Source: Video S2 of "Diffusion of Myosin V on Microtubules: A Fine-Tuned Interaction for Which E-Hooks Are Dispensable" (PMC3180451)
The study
The authors use TIRF microscopy of purified proteins, with no cells, to ask how myosin V, a motor that walks on actin, interacts with microtubules. They test the roles of a charged surface loop of the motor (loop 2) and of the negatively charged tubulin tails (E-hooks).

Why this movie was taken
It is the reference case, wildtype motor on untreated microtubules in low salt (25 mM KCl). The motor is a shortened two-headed chicken myosin Va, labelled through a Cy3 anti-FLAG antibody and seen as bright particles. The microtubules, of porcine brain tubulin labelled with Atto488, are fixed to the glass and seen as dim filaments. No ATP is listed in the assay buffer. Colours are false; excitation was at 532 nm. Single panel, 236 frames at 5 frames per second (about 47 s of real time), displayed at three-fold speed; no printed clock. Scale bar 2 µm.

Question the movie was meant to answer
How does a single wildtype myosin V molecule behave on a microtubule over time, and does its position change, and if so in what manner?

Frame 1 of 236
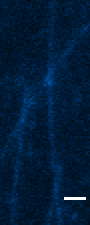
Myosin V is a two-headed motor that normally carries cargo by stepping hand over hand along actin, each head's grip set by its ATP cycle. Here it is offered a microtubule, a track its heads did not evolve to step on. Any attachment is therefore probably electrostatic: the positively charged loop 2 on the motor head could be drawn to the acidic E-hooks that project from tubulin, and 25 mM KCl screens such charges only weakly. With no ATP listed, there is no obvious fuel for directed stepping, so the useful distinction is between a motor that sticks in place, one that wanders back and forth by thermal diffusion, and one that drifts steadily one way.

At the start, the tracks are in place but no motor is clearly on them. The Atto488 microtubules form faint, long filaments, some of which converge or cross, giving a molecule several possible paths. The brightest patch, where an oblique microtubule appears to meet a long one, is only modestly above filament level and elongated along the track. Overlapping tubulin could explain it, as could a dim or moving Cy3-labelled motor; a single frame cannot separate these. Movement, or a much brighter compact particle, would identify a motor.

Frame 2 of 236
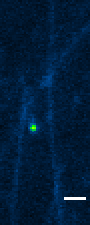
A Cy3-labelled myosin V has probably just come out of solution and been caught at the surface. Within one 0.2 s frame, a compact spot far brighter than tubulin appears where there was none. A free motor of this size should diffuse several square micrometres per second and blur across the exposure, so a tight spot implies that something held it for much of that time. A dye recovering from a dark state could also switch on this abruptly.

What holds it is unclear. The motor lies about 1 µm to the side of the nearest clearly visible microtubule, too far for loop 2 to be touching that filament's E-hooks. It may be on a fainter microtubule or stuck to the glass; movement along a line would favour a track. Meanwhile, the patch at the microtubule junction stays dim and in place, which fits overlapping tubulin better than a motor.

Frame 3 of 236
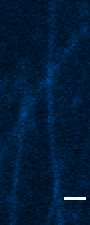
The labelled particle has most likely let go and returned to solution. Its bright spot is gone after a single exposure, and no spot of similar brightness appears on either neighbouring microtubule, so nothing shows it transferring to a track. Being absent in the frames before and after, it was held for less than about 0.4 s. That suggests a weak, passing contact, probably with the glass or a blocking protein, since it sat about 1 µm from the nearest clear filament.

Bleaching or blinking of Cy3 could also end the signal, although an antibody carrying several dyes would less readily go dark all at once. The particle might even have been free antibody with no motor attached. This visit therefore says little about loop 2 and the E-hooks.

The microtubules remain in place, and the slightly brighter patch on the filament beside the lost spot is within flicker, too dim to call a motor.

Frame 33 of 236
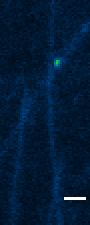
Myosin V has now landed on a microtubule and is probably diffusing along it while staying bound. A bright particle attaches to the long microtubule about 0.5 µm from the filament crossing, within about 1 s of the last note, and remains for at least 5 s. It slides about 1.4 µm through the crossing in 1.2 s, returns about 1.1 µm in 0.8 s, stays within roughly 0.1 µm for 2 s, then moves about 1 µm out along the oblique microtubule.

Reversal argues against directed stepping, and the larger shifts exceed myosin V's usual pace on actin, a few hundred nanometres per second. Thermal motion fits better. Loop 2 could hold the head loosely to the flexible E-hooks, giving many weak contacts that let it slide without letting go. That mechanism is untested here.

The 2 s hold already lies on the oblique filament, roughly 0.15 µm to the side of the long one, so the motor appears to have changed track just before it paused. At that separation its two heads, spaced about 36 nm when both grip actin, would struggle to bridge the filaments. A crossing evidently lets the motor change tracks, though release and rapid rebinding remains possible. This long, on-track visit contrasts with the earlier off-filament flash.

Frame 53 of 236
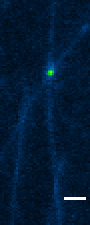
Myosin V stays on the microtubules for another 4 s and reverses again, which strengthens the case for diffusion. It edges outward along the oblique microtubule, then slides back about 0.65 µm in 0.8 s. It wanders over about 0.3 µm for some 2 s, still on the oblique filament and about half a micrometre or more from the crossing, then moves another 0.5 µm in about 0.6 s to where the two filaments meet. The net shift of about 1.1 µm undoes its earlier excursion onto the branch.

These displacements correspond to a diffusion coefficient of very roughly 0.1 µm²/s, far below that of a free motor, as expected if contacts with tubulin constantly form and break. Loop 2 and the E-hooks remain the likely but untested partners.

The slow stretch does not need both tracks: there the filaments lie about 0.4 µm apart, much too far for two heads to bridge. Chance, or stickier contacts along the oblique filament, would do. Now that the motor is back where the filaments meet, which one holds it cannot be resolved. The slightly brighter spot is probably Cy3 fluctuation or added tubulin signal.

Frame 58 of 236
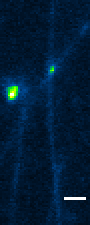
Myosin V stays bound close to the crossing and hardly moves. It shifts about 0.2 µm back onto the oblique microtubule in the first 0.2 s, then holds within roughly 0.1 µm for the remaining 0.8 s. With the earlier estimate of 0.1 µm²/s, free sliding would typically carry it about 0.4 µm in that time. The hold is therefore a real slowing or a run of small thermal steps. It sits about 0.2 µm to the side of the long filament, too far for one head to grip each microtubule, so stickier contact with a single filament is the better guess.

A second labelled particle appears within one frame while the first is still in place, so it is a separate arrival and not the same motor jumping. It sits about 1 µm from the nearest clear filament, so it is probably touching the glass or a faint, unseen track. It is much brighter and broader than the bound motor, suggesting a cluster of motors or antibodies; its elongation could mean two particles or movement during the exposure. Its persistence and path will show whether it engages a microtubule.

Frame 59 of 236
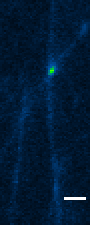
The second particle has left the surface after a single exposure, so it was held for less than about 0.4 s, much like the off-filament flash at the start. No comparable signal appears on either neighbouring microtubule, so it did not visibly transfer to a track. Such a bright particle, probably carrying many Cy3 dyes, is unlikely to bleach all at once. Release is the likelier explanation, and its elongated shape now fits a cluster drifting through the thin illuminated layer or briefly touching the glass.

Myosin V at the junction stays bound and moves no more than about 0.1 µm, too little in 0.2 s to distinguish holding from slow sliding. Its visit has now lasted about 10 s. Against two off-filament contacts that each ended within a frame or so, this suggests that tubulin, rather than the surface in general, retains the motor. With so few events, and with antibody clumps possible among the flashes, that remains suggestive and does not identify loop 2 or the E-hooks.

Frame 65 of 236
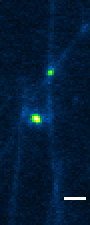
Myosin V keeps its hold close to the crossing, but its grip is loose. It moves roughly 0.25 µm to the crossing and back onto the oblique microtubule within two frames, stays within about 0.1 µm for some 0.6 s, then shifts to nearly the same position at the crossing again. Free sliding at the earlier rough estimate would typically carry it about 0.5 µm in these 1.2 s, so the motor seems mildly confined without being frozen. Weak contacts that break and re-form with tubulin would allow this. With so few steps, switching between two preferred sites cannot be told from chance.

Another very bright particle arrives within one frame, about 1.3 µm from either flanking microtubule, while the first motor remains bound. It is probably a cluster of motors or antibodies touching the glass. Faint haze reaching toward both filaments could be its halo or movement during the exposure, and does not show binding to tubulin.

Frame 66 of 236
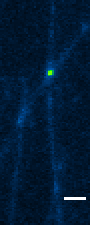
The third off-filament particle has let go after one exposure, so it was held for less than about 0.4 s, like the two before it. Its release may have been incomplete. The haze toward the long microtubule faded with the particle, which makes it halo or motion blur, but on the other side an elongated patch of extra signal remains on the neighbouring filament, where the oblique microtubule crosses it. The tubulin there was dimmer before the particle arrived. A faint labelled fragment may therefore have been caught on a microtubule; a filament segment moving closer to the glass is the alternative. Simultaneous bleaching of so bright a particle is unlikely.

Myosin V stays where the microtubules meet, shifting by less than about 0.1 µm, too little to mean anything in 0.2 s. Its visit now exceeds 11 s, against three brief contacts away from clear filaments. This adds to the case that tubulin retains the motor while the blocked glass does not, with the caution that those flashes may be antibody or motor clumps and so are not a matched comparison.

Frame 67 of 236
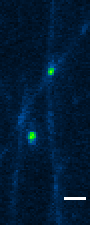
A fourth labelled particle has touched down off the clear tracks, within one frame and only 0.4 s after the third appeared. It sits about 1 µm from the nearer microtubule and almost 2 µm from the other, beyond the reach of loop 2, so it is probably touching the glass or an unseen filament. A freely diffusing motor could cover 1-2 µm in that time, so this may be the third particle returning after a brief excursion into solution; a new arrival is equally possible. In that case, the off-filament contacts counted so far would not all be independent. Its peak is similar to the bound motor's, so it need not be a large cluster, and its faint trailing edge suggests movement during the exposure.

Myosin V remains at the microtubule junction, shifted by only about 0.1 µm, which is uninformative over 0.2 s. Whether the newcomer lasts beyond this frame will show if it is truly held.

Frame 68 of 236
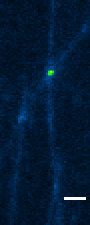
The fourth off-filament particle was not stably held either: it has left after one exposure, so its contact lasted less than about 0.4 s. No particle of similar brightness appears on either flanking microtubule. Release into solution is the likeliest explanation, although this particle was no brighter than the bound motor, so bleaching or blinking of a few Cy3 dyes is harder to exclude than for the brighter clusters.

The patch on the neighbouring filament predates this particle and persists, well above that filament's usual level. It carries perhaps a third of the bound motor's signal. It could be a weakly labelled motor or fragment retained by tubulin since the third particle touched down; a lifted or lowered stretch of filament could also brighten.

Myosin V remains at the microtubule junction, shifting only about 0.1 µm, with its visit now near 12 s. The contrast still favours retention by tubulin over the glass, but this fourth flash adds little independent weight if it was the third particle touching down again.

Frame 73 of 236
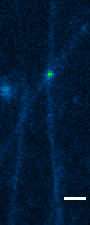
Myosin V remains loosely held where the microtubules meet, about 13 s into its visit. It stays within roughly 0.1 µm for 0.6 s, shifts about 0.25 µm along the tracks in one 0.2 s step, then holds there. This hold, shift and hold resembles its earlier small moves at the junction and again falls short of the ~0.45 µm expected from free sliding over 1 s. Contacts that break and re-form, perhaps with both filaments, could explain this, but chance remains possible.

A fifth labelled particle appears in the last frame, about 1.6 µm from the nearest clear filament and so beyond loop 2's reach. Its signal is broader and has a dimmer peak than the bound motor's, suggesting a particle moving during the exposure or slightly above the glass, not one firmly attached.

The brighter patch on the neighbouring filament fades over about 0.6 s. Fixed tubulin overlap alone would not explain that, so a loosely anchored filament segment moving in depth, or a faint label leaving, is also possible.

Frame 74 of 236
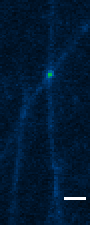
The fifth off-filament particle was not stably held either, and has gone after a single exposure, so it stayed less than about 0.4 s. Its broad signal already suggested loose contact or motion near the glass, and release into solution fits best. It lay only about 0.5 µm from the edge of the imaged area, so it could also have drifted sideways out of view. No comparably bright spot appears on the neighbouring microtubule, so a transfer to tubulin is not seen.

Myosin V stays bound where the microtubules meet, moving less than about 0.1 µm, which is uninformative over 0.2 s. Its slight dimming is within Cy3 flicker and does not suggest detachment.

The neighbouring filament stays at its ordinary level after the patch that faded before. That keeps open a faint labelled molecule held on tubulin for about 1 s and then lost, although movement of the filament in depth would look similar.

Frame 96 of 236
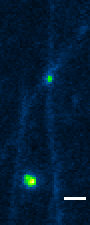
Myosin V stays bound for another 4.4 s, sliding back and forth over a short stretch near the filament crossing. It moves about 0.55 µm one way in 1.4 s, returns nearly all of that distance over the next 1 s, holds within 0.1 µm for about 1.4 s, then goes out again by about 0.3 µm. These repeated reversals fit thermal diffusion, not directed stepping. Its total range is about half a micrometre, whereas the earlier 0.1 µm²/s estimate would give a typical net shift of about 0.9 µm. The motor therefore still seems mildly confined, though one path cannot exclude chance.

Its displacements follow the long microtubule more closely than the oblique one, so that filament is now its main track. A head tethered to both filaments looks less necessary, but brief contacts with the second remain possible.

A sixth, very bright, elongated particle has arrived about 1.4 µm from the nearest clear microtubule, within the last 0.2 s. It is probably another cluster touching the glass; how long it stays is not yet known.

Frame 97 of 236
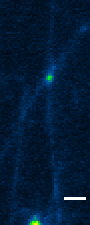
The sixth off-filament particle was not held in place: its original spot is empty after 0.2 s. A comparably bright particle now sits about 3.8 µm away, cut off by the edge of the imaged area. If it is the same particle, it probably released and touched down again after a hop through solution. One such hop is plausible for a freely diffusing motor or small cluster, perhaps helped by flow, but far too long for the sliding seen on tubulin. A departure and an unrelated arrival would look the same. The new position is about 2 µm from either clear filament, so neither is guiding it. Possible re-touching again means that the off-filament flashes should not all be counted as independent.

Myosin V at the crossing moves less than about 0.1 µm, too little to interpret, and its visit reaches about 18 s. Its persistence beside a particle that left its spot within a frame or so still favours retention by tubulin.

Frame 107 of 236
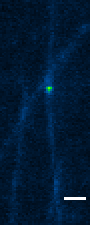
Myosin V slides away from the filament crossing along the long microtubule, covering about 1 µm in 2 s while staying bound. It does this in two bouts: about 0.65 µm in 0.4 s, a hold of at least 0.6 s, another 0.3 µm within 0.4 s, then a second hold. Both moves go the same way, but after so many reversals this need not mean directed stepping. Free diffusion at the earlier estimate would typically give about 0.6 µm, so 1 µm is unremarkable.

The motor now lies over 0.5 µm from the oblique filament, too far for its heads to bridge both. It still pauses here, so my idea of a special sticky junction site looks weaker; pausing on one microtubule, or chance, suffices.

The off-filament particle is gone from its edge position. A dimmer, blurred signal appears about 2.7 µm away after 0.4 s, then vanishes, fitting further hopping through solution or a new arrival. Myosin V's visit is near 20 s.

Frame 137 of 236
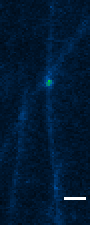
Myosin V pauses on the long microtubule and then reverses toward the crossing, so the outward slide in the last note was not the start of directed travel. For the first second it barely moves, within about 0.1 µm. It then jitters over about 0.35 µm for some 3 s, on average slightly farther out, returns nearly 0.7 µm within 1 s, then edges another 0.1 µm or so toward the crossing. It stays in line with the filament throughout, and its visit now lasts about 26 s. Thermal sliding without lasting direction, with the motor held by weak, renewable contacts, still fits best.

Mobility varies along the path: this stretch gives roughly 0.04 µm²/s, well below the first 10 s. The near-standstill is a stronger sign than the lower average, because a motor sliding freely would seldom stay so still for so long. It also lies well away from the oblique filament, so holding does not need two tracks. A patch of tighter contact on one microtubule, or a tighter binding state of the heads, could cause it. The motor's signal also falls by about a third early in this stretch, probably through loss or blinking of some Cy3.

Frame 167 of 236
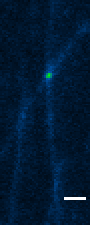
Myosin V stays bound for another 6 s, alternating between a hold and a slide back toward the filament crossing. It moves about 0.2 µm farther away within the first 0.4 s, then stays within roughly 0.1 µm for 2 s. It next covers about 0.85 µm toward the crossing in 1.6 s, then retreats and returns by about 0.3 µm. Its net shift is about 0.6 µm.

These moves average roughly 0.03-0.04 µm²/s, and at that rate free sliding would typically carry it about 0.7 µm in 6 s. The net shift needs no directed stepping, but the average blends a near-standstill with a faster slide. The hold again lies away from the crossing.

The oblique microtubule continues faintly past the crossing and appears to run on across the neighbouring filament, making a second crossing there, which explains the brighter tubulin at that spot. The motor is again close enough to touch both tracks, but it does not visibly switch.

Its visit reaches about 32 s. Its signal is about 40% below that of the first 2 s but brighter than in the previous stretch, so part of the change is blinking or depth, not steady bleaching. Loose, renewable contacts can evidently combine mobility with long retention, as loop 2 and the E-hooks might provide, though neither is tested here.

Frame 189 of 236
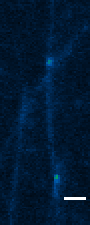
Myosin V holds nearly still near the filament crossing, then slides quickly along the long microtubule to its other side. It creeps about 0.3 µm over the first 3 s, covers roughly 1.1 µm in the next 0.6 s, then settles back by about 0.1 µm. Even at 0.065 µm²/s, about the average for the visit so far, 0.6 s of sliding would typically give only about 0.3 µm, so this jump sits poorly with one constant rate. The motor may alternate between tighter and looser contacts, or have let go and rebound nearby. The path follows the long filament and not the oblique one, so this time it passes the crossing without taking the branch.

Its signal is dimmer, starting before the jump, which suggests loss or blinking of some Cy3 dye. Replacement by another motor cannot be fully excluded; otherwise the visit reaches about 36 s.

A second labelled particle has appeared within the last 0.2 s, about 10 µm away and directly on the long filament's line. Unlike the earlier off-filament flashes, it could be a motor captured by tubulin; its persistence and movement will test that.

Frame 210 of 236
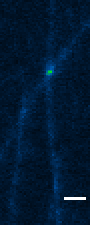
Myosin V slides quickly back to the filament crossing and then holds there. It covers about 0.8 µm within 0.8 s, reversing most of its last fast slide, then moves about 0.3 µm farther and stays within roughly a quarter of a micrometre for the final 2.8 s. Two fast moves in opposite directions argue against directed travel and fit a motor alternating between loose and tighter contacts, though brief release and rebinding remains possible. Another pause where both microtubules are in reach modestly revives the idea of a stickier crossing, although the motor has also paused away from it.

Its brightness has largely recovered, so permanent Cy3 loss no longer explains the latest dip; blinking or motion is likelier, and exchange of motors cannot be excluded. If it is the same motor, its visit is near 40 s.

The second particle on the long filament's line was gone in the next frame, so it was held for less than about 0.4 s, as brief as the off-filament flashes. Either not every encounter with a microtubule leads to retention, or it was not a motor bound to tubulin at all.

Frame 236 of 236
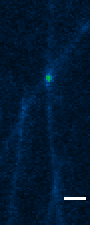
Myosin V lingers around the filament crossing and is still bound when the recording ends, but it does not lock in place. It shifts about 0.35 µm along the long microtubule in the first 0.8 s, then ranges over about 0.7 µm for 4.4 s, reversing often and ending only about 0.2 µm from where that stretch began. Its frame-to-frame steps are as large as earlier in the visit, so its contacts here are loose. Free sliding would often cover somewhat more ground, about 1 µm, but a range this small is well within chance, so this ending gives little support for a sticky crossing or for a grip on both filaments.

If this is one motor throughout, it stayed for at least 45 s, and its true dwell is longer. Over that time it went back and forth, mixing near-standstills with fast slides, without lasting drift: one-dimensional diffusion, not directed walking. Weak loop 2 contacts with E-hooks could explain this, but only altering loop 2, removing the tails or raising salt would test it. In other work, myosin V's diffusive hold on microtubules lengthened kinesin runs, so such tethering may help cargo stay near its track.

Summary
Myosin V, an actin motor, is held on microtubules probably by weak contacts, perhaps between its positively charged loop 2 and tubulin's acidic E-hooks. In low salt, such contacts could break and re-form fast enough to let it slide without leaving. The tracks start without a clear motor. One lands on the long filament at about 1.4 s, slides 1.4 µm and back, changes to the oblique filament and explores it by 6.4 s, and returns to the crossing by about 10.4 s. It lingers near there until roughly 19 s, slides about 1 µm away along the long filament by 21 s, and drifts back by 33 s. Near 36.5 s it makes a fast slide of about 1.1 µm, largely reversed before 39 s. It is still bound near the crossing at 47 s, jittering over about 0.7 µm, a visit of at least 45 s if it is one molecule. Labelled particles away from clear filaments, by contrast, left their spots within a frame or so. Thermal motion can supply these movements; no fuel-driven stepping is needed.

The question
Its position does change: the bound myosin V diffuses back and forth along the microtubule, with pauses and fast slides, and shows no lasting direction. The movie answers this clearly for the one long visit. Its mean squared displacement grows almost in proportion to time from 0.2 to 6 s, as diffusion predicts and steady walking does not, giving about 0.06-0.07 µm²/s overall, with slower and faster stretches. Frames 8-53 show reversals and a change of filament; 97-107, 107-167 and 182-194 show outward and return movement; 236 shows it still bound. It answers only partly for myosin V in general: this is one path, its brightness fluctuates and roughly halves, so neither a single molecule nor an unchanged one is proven, and neither loop 2, E-hooks nor salt was varied here. In the companion movies, particles also stay on and move along a microtubule with wildtype motor in 100 mM KCl, with the Minus13 motor, and with wildtype motor on microtubules lacking E-hooks. The last roams over about 4 µm for a minute, so E-hooks are not strictly required; single examples cannot rank binding strength.

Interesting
1. The motor alternates between holding and sliding (frames 104-112, 139-149, 182-194). In the firmest hold it stays within about 0.06 µm for 1.6 s, which one constant diffusion rate rarely allows. It may have tighter and looser states, such as one or two heads engaged, or may briefly release and rebind. Good confidence in the alternation, low in the cause. Test with faster imaging of many molecules, single-headed motors and defined nucleotide conditions.

2. The motor changes filament at the crossing: it follows the oblique filament in frames 29-50 but the long one through the same region in frames 183-192. Several holds near the crossing (frames 18-27, 54-59) lie 0.15-0.2 µm from the other filament, too far for two heads to bridge, so pausing there does not show a two-track grip. High confidence in the switch, low in how it happens. Test by comparing dwell and switching at many crossings with single filaments, using one- and two-headed motors.

3. Retention varies widely: about 45 s for one motor, about 1 s for a dim patch on the neighbouring filament (frames 65-70) that may be a weakly labelled molecule, and under 0.4 s for a particle in line with the long filament (frame 189). Glass contacts were brief here, but in the companion movie without E-hooks an off-filament particle stays put for over a minute. Lattice differences, clustering or motor-free antibody could explain the spread. Low confidence. Test with antibody-only controls, directly labelled motors, bleaching-step counts and dwell-time distributions.

